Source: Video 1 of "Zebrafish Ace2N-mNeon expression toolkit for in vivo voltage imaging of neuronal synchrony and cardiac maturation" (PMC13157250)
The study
The authors put the genetically encoded voltage indicator Ace2N-mNeon under several zebrafish promoters, inject the constructs into one-cell embryos (transient Tol2 expression), and image expression and membrane voltage in living embryos, mainly in neurons and heart.

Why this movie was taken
It accompanies the heart recordings. The embryo (Casper zebrafish, listed as 4 dpf) expresses cmlc2:Ace2N-mNeon in cardiomyocytes. It was incubated about 4 h in 100 µM para-aminoblebbistatin, a drug used to inhibit contraction, and mounted in agarose. Single greyscale panel: indicator fluorescence, wide-field, one z-plane, low excitation light. Brightness depends on indicator amount and can also change with membrane voltage. By this age the heart has an atrium and a ventricle, but neither is labelled in the frames. Heart recordings were made at 100 frames per second for 10 s; the movie's playback rate and any processing are not stated. No clock or scale bar.

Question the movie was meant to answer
Under these imaging conditions, does the heart wall move, and how much?

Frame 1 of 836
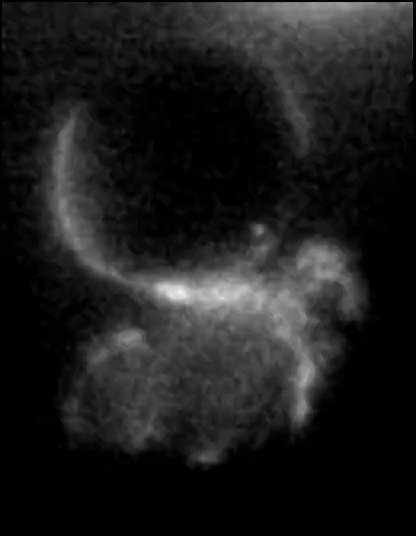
The system is the two-chambered heart of a living zebrafish larva. In zebrafish, pacemaker cells at the venous inflow start each beat. Depolarization spreads between cardiomyocytes through gap junctions, crosses the atrium, slows at the atrioventricular canal and then excites the ventricle, in other work about two to four times a second (PMC4886532, PMC8771564). Calcium entry then drives actomyosin contraction. Para-aminoblebbistatin inhibits the myosin motor, so it should uncouple the last step and leave the electrical one largely running. That matters because wall movement alters brightness and can mimic a voltage signal. In Ace2N-mNeon, depolarization lets the rhodopsin quench mNeon more strongly, dimming it.

The mottled, rounded structure with brighter edge patches is probably the ventricle. Its uneven signal fits mosaic Tol2 expression, though wall seen edge-on and out-of-focus light would also contribute. The thin curved wall around the dark disc is probably the atrium seen edge-on, because the disc is about as wide as the ventricle, whereas a larval eye is normally much wider than one heart chamber. The disc would then be the atrial lumen, perhaps darkened by pooled blood, although pigmented eye behind it is not excluded. The brightest band lies where the two chambers meet. One frame cannot show whether the wall is still, or where the heart is in its electrical cycle.

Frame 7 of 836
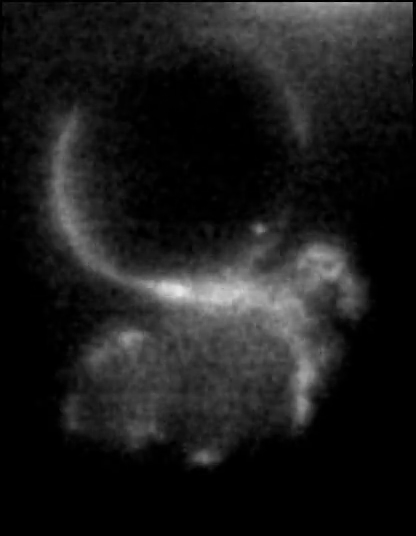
Both heart chambers are between depolarizations and mechanically still. The atrial wall holds a steady fluorescence over these frames, the ventricle is near the bright end of its range, and neither shows the chamber-wide dimming that Ace2N-mNeon should give when its cells fire. The bright patches on the ventricle's upper side, lower tip and side wall keep their spacing and outline, and the atrial wall neither shortens nor bulges.

This is what para-aminoblebbistatin should produce if myosin cannot generate force, but the interval is too short to show it. If each movie frame were one camera frame, only about 60 ms has passed, a fraction of a normal beat, so an untreated heart between contractions could look just as still. The small brightness changes within the band and patches are no larger than the flicker between neighbouring frames; only an average over a whole chamber can show its electrical state. A span covering several expected beats is needed to test for stillness.

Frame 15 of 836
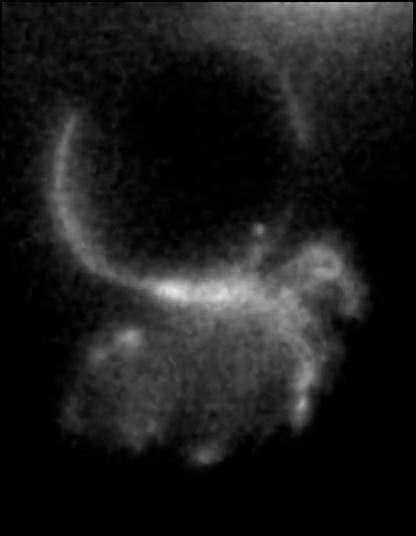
The atrium is just starting to depolarize at the end of this interval. Its wall keeps its resting fluorescence up to frame 13 and then slips by about 3% by frame 15, which is what Ace2N-mNeon should do as the rhodopsin quenches mNeon more strongly. One step this small is barely above the flicker, so by itself it is only a hint. The ventricle has lost the slight extra brightness it had around frame 7, but gradually, without a sudden drop.

Neither chamber contracts. The ventricular patches at the upper side and lower tip keep their spacing, and the side wall neither shortens nor pulls inward. The fine texture in the band where the chambers meet reshuffles from frame to frame without moving along the tissue, so I read it as noise.

At one camera frame per movie frame, about 140 ms would have passed since the start, less than half a normal beat. That conversion is uncertain, because 836 frames do not match the 1,000 expected from a 10 s recording.

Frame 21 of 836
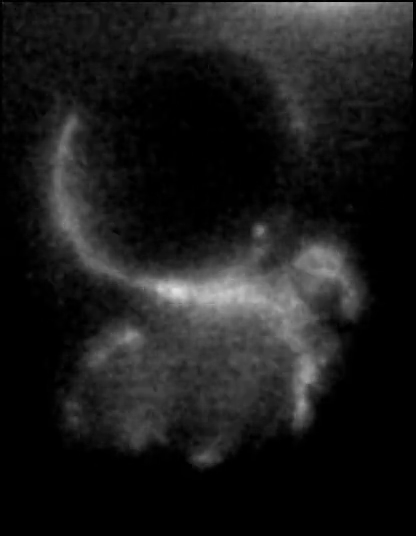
The atrium fires. Fluorescence along its curved wall drops to about 5% below baseline at frame 17, is already recovering at frame 19 and is nearly back by frame 21. A fast fall followed by a slower return is what Ace2N-mNeon should report when atrial cardiomyocytes depolarize together and then repolarize. The ventricle and the lobe beside the atrium show no matching drop, so the change is not a flicker of the lamp or of the whole image.

The impulse has therefore crossed the atrium but has not yet excited the ventricle, as expected if conduction slows at the atrioventricular canal. The atrial wall stays in place while it dims, and the ventricular patches keep their spacing. Excitation without visible shortening is what a blocked myosin motor should give, though one atrial event alone cannot show that the block is lasting. The slightly redrawn outline of the lobe is probably noise and video compression.

At one camera frame per movie frame, about 200 ms would have passed since the start, and the atrial dimming takes roughly 60 ms.

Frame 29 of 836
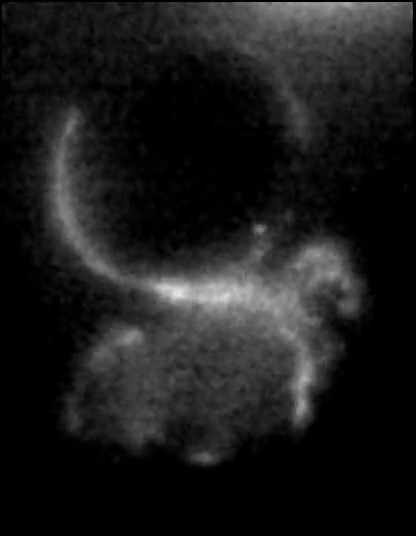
The ventricle now fires in its turn. Averaged over the mottled chamber, Ace2N-mNeon dims to about 4% below baseline at frame 25 and 6% at frame 27, then returns to baseline by frame 29, while the atrial wall stays at its resting brightness. The ventricle reaches its lowest point about ten frames after the atrium, or about 100 ms if each movie frame is one camera frame. That pause is probably conduction delay at the atrioventricular canal, which in a beating heart gives the ventricle time to fill. In other work on zebrafish hearts at 102 hpf, atrial and ventricular action potentials are likewise clearly separate (PMC4161048).

No contraction follows. The patches at the upper side and lower tip and the lower end of the side wall stay put, so the cardiomyocytes depolarize without visible shortening. The upper part of the side wall looks slightly narrower, but its outline flickers from frame to frame at this signal level, so I would not call it a twitch. A block between excitation and force gains support.

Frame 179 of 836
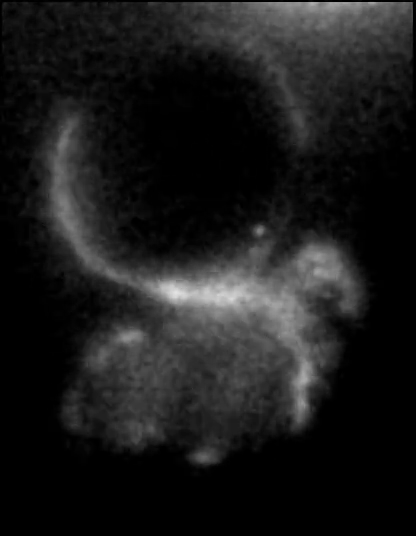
The heart keeps a regular electrical rhythm without pumping. Since the last note the atrial wall has dimmed five more times, about every 29 frames, and each time the ventricle has followed about ten frames later: six paired beats so far. At one camera frame per movie frame this is about 3.4 beats per second, within the range reported for larval hearts. The order supports my chamber reading, since the gap from the curved wall to the mottled chamber is about half the gap back again, as expected for atrium followed by ventricle. By frame 179 both chambers are between beats.

The myocardium has kept its resting shape through all six beats, with no lasting shortening, dilation or drift. The patches at the upper side and lower tip and the lower end of the side wall are where they were. The wall's junction with the band alternates between a smooth arc and a more broken outline, but not in step with the beats, so noise and compression are the likely cause. The uncoupling of excitation from contraction is now repeated rather than a single instance.

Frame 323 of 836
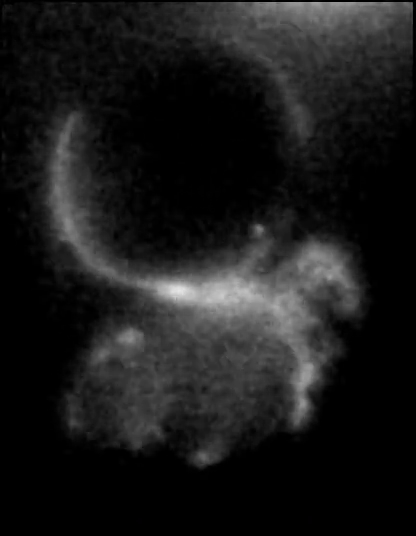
Excitation continues through this interval, with five more paired beats, making eleven. Each starts with a brief dimming of the atrial wall and passes to the ventricle after the same delay, so conduction through the atrioventricular canal has not failed once. By frame 323 both chambers are between beats.

The heart nevertheless remains in one resting shape. The patches at the upper side and lower tip and the lower end of the side wall keep their places relative to each other and to the atrial wall, with no contraction, dilation or drift. If each movie frame is one camera frame, about 3.2 s has passed since the start. A long pause between beats can no longer explain the stillness, because the beats are occurring electrically; sustained loss of force is the better explanation.

The ventricular wall's junction with the band still varies in outline, but the bright ends on either side do not pull together. The larva can probably tolerate this block for a while: in other work, zebrafish do not need a contracting heart in their first days because oxygen diffuses through the tissues (PMC4161048).

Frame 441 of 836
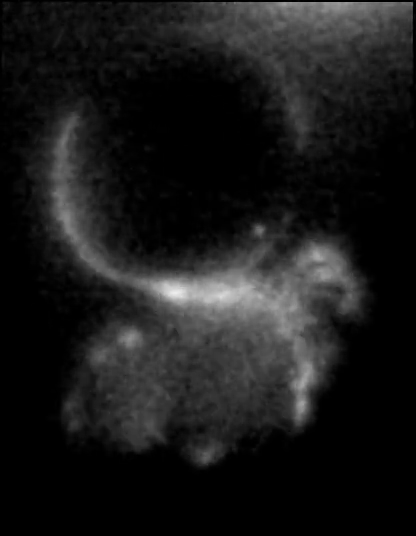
The heart keeps firing and keeps its shape. Four more atrial dimmings, each followed by the ventricle, bring the count to fifteen beats, still about 29 frames apart, so the pacemaker is neither slowing nor skipping. At frame 441 both chambers are between beats. The patches at the upper side and lower tip and the lower end of the side wall keep their positions relative to the atrial wall. With almost no active force, this shape is probably held by passive elasticity of the sarcomeres (titin) and the extracellular matrix.

The upper part of the ventricular side wall looks straighter now than its earlier arc, but it switches between arc and broken outline several times within a few tens of frames. These switches lack the ordered inward pull and slower relaxation of a beat, and do not follow the electrical rhythm by eye, so noise and compression explain them better than residual contraction.

At one camera frame per movie frame, about 4.4 s has passed. Fifteen excitations without a visible contraction point to failure downstream of the membrane action potential.

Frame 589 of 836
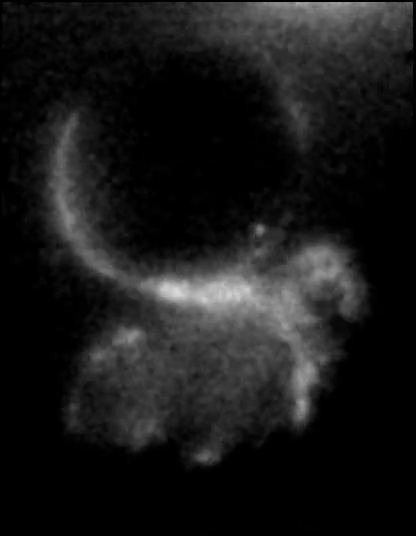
The heart still fires without pumping, so there is no sign that the block of force is wearing off under this excitation light. Five more atrial and ventricular dimmings bring the count to twenty beats, through about 5.9 s if each movie frame is one camera frame. In other work, para-aminoblebbistatin is more photostable than its parent drug under GFP-type excitation (PMC4886532). Yet the authors title their companion recordings restoration of heart contractions by blue light, and in the 102 hpf one the ventricular wall's excursions grow to about twice their size while the atrial dimming is already present. If inhibition were failing here, contractions should emerge and grow. Instead, the patches at the upper side and lower tip and the lower end of the side wall keep their spacing. The low light used here is probably part of the reason.

The upper-side patch looks elongated rather than round, and the side wall beneath the band is again a smooth arc, but both shapes come and go without matching pull in neighbouring myocardium. At frame 589 both chambers are between beats.

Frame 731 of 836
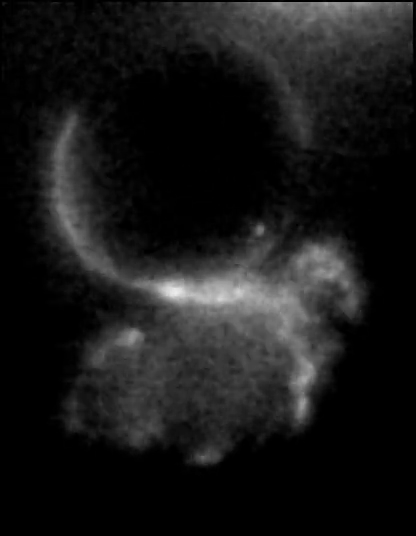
The heart remains electrically active and mechanically quiet. Five more atrial beats, each followed by the ventricle, bring the count to twenty-five, through about 7.3 s if each movie frame is one camera frame. The atrial wall still dims by about 7% and the ventricle by about 3 to 5% on a typical beat, so the voltage response has not faded. Because the wall is this still, fluorescence averaged over a fixed piece of myocardium reports depolarization with little help from movement.

The patches at the upper side and lower tip and the lower end of the side wall keep their spacing. The wall below the band again changes between an arc and a kinked outline without an ordered pull and relaxation.

The resting fluorescence has slowly declined since the start, by about 9% in the atrial wall and roughly 5 to 8% in the ventricle. This is probably gradual bleaching of mNeon under continuous light; the glow outside the heart has faded by a similar fraction, so bleaching of background or a change in the lamp may contribute. The fall is slow and steady, quite unlike the brief dips of each beat.

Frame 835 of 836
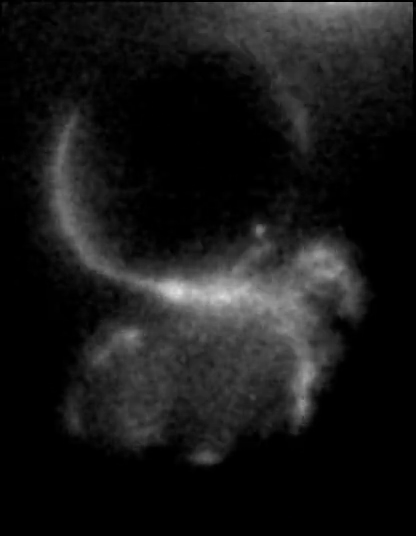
The heart ends the movie still beating electrically and still not pumping. Four more atrial dimmings bring the total to 29, about 29 frames apart throughout, with 28 ventricular responses; the last atrial beat, at frame 831, comes too late for its ventricular response to be recorded. If each movie frame is one camera frame, that is about 3.4 beats per second over 8.3 s. The myocardium ends in essentially the shape it began with. Any displacement of the ventricular wall in step with the beat is less than about half a percent of the ventricle's width, whereas in other work a beating larval ventricle shortens by about 25% (PMC8771564).

Over roughly the last 0.3 s, the wall below the band goes from kinked to smooth arc, back to broken, then to an arc again; these reversals do not follow the single pull and relaxation of a beat.

Failed pacemaking or conduction cannot explain the stillness, because both chambers keep firing in order. Failed calcium entry is not measured here, but other work with this drug finds calcium transients persisting and enlarged (PMC11118826). Myosin inhibition is therefore the likeliest cause, though this movie has no untreated heart for comparison.

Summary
In a normal larval zebrafish heart, pacemaker depolarization spreads through coupled cardiomyocytes, calcium enters, and myosin pulls on actin to squeeze the atrium and then the ventricle. Para-aminoblebbistatin should block the myosin step and leave excitation largely intact, and this movie shows that separation. Ace2N-mNeon in the curved wall around the dark disc, which I read as the atrium, dims briefly by about 7% every 29 frames; the mottled chamber, which I read as the ventricle, dims by about 3 to 6% roughly ten frames later. I count 29 atrial and 28 ventricular depolarizations, the last atrial one falling too close to the end for its partner to be seen. If each movie frame is one camera frame, the rate is about 3.4 beats per second and the atrioventricular delay about 100 ms. Through all of them the myocardium kept one resting shape, with no visible contraction, dilation or drift. Resting fluorescence fell slowly by about 4 to 9%, probably mainly bleaching. Because both chambers fire in order, failed pacemaking or conduction cannot explain the stillness; strong myosin inhibition is the likeliest cause, although calcium was not measured.

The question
The heart wall makes no visible pumping movement. Frames 1, 179, 589 and 835 show the preserved shape, and following the bright patches, side wall and tip through the movie shows no excursion in step with the beat larger than about half a percent of the ventricle's width. A beating larval ventricle in other work shortens by about 25% (PMC8771564). Smaller apparent shifts do follow the beat, but uneven dimming across an edge can create them, so they are an upper limit rather than proof of motion. There is no scale bar, one plane can hide movement in depth, and no untreated heart is shown. The authors' companion recording at 102 hpf, titled as restoration of contraction by blue light, shows what returning motion looks like: its ventricular wall moves with every beat and by a growing amount. The stillness here therefore probably depends on the low light as well as the drug.

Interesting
1. The ventricle's dimming lasts only about five frames and is followed by a rise about 3% above its mean brightness and then a slow decline, although zebrafish ventricular action potentials are described as having a long plateau (PMC8771564). Slight residual motion, light from the overlapping atrium or altered membrane currents could shape it (low confidence in any one). Recording with a voltage-insensitive reference protein, and at higher drug doses, would separate these.

2. The bright band between the chambers carries both the atrial and the ventricular dimming, each at about 2 to 3%. It is probably overlapping myocardium at the atrioventricular boundary, perhaps including the canal (moderate confidence). Optical sections would show whether canal cells fire at an intermediate time, which would locate the conduction delay. The lobe beside the atrium dims with the ventricle, so it is probably the outflow end of the ventricle; chamber-specific myosin labels would test this.

3. The disc enclosed by the atrial wall is darker than its surroundings throughout. Its size and the electrical signal around it suggest an atrial lumen, perhaps filled with pooled blood that absorbs light, but pigmented eye behind it is possible (moderate confidence). A z-stack with an endocardial or red-cell marker would identify it.

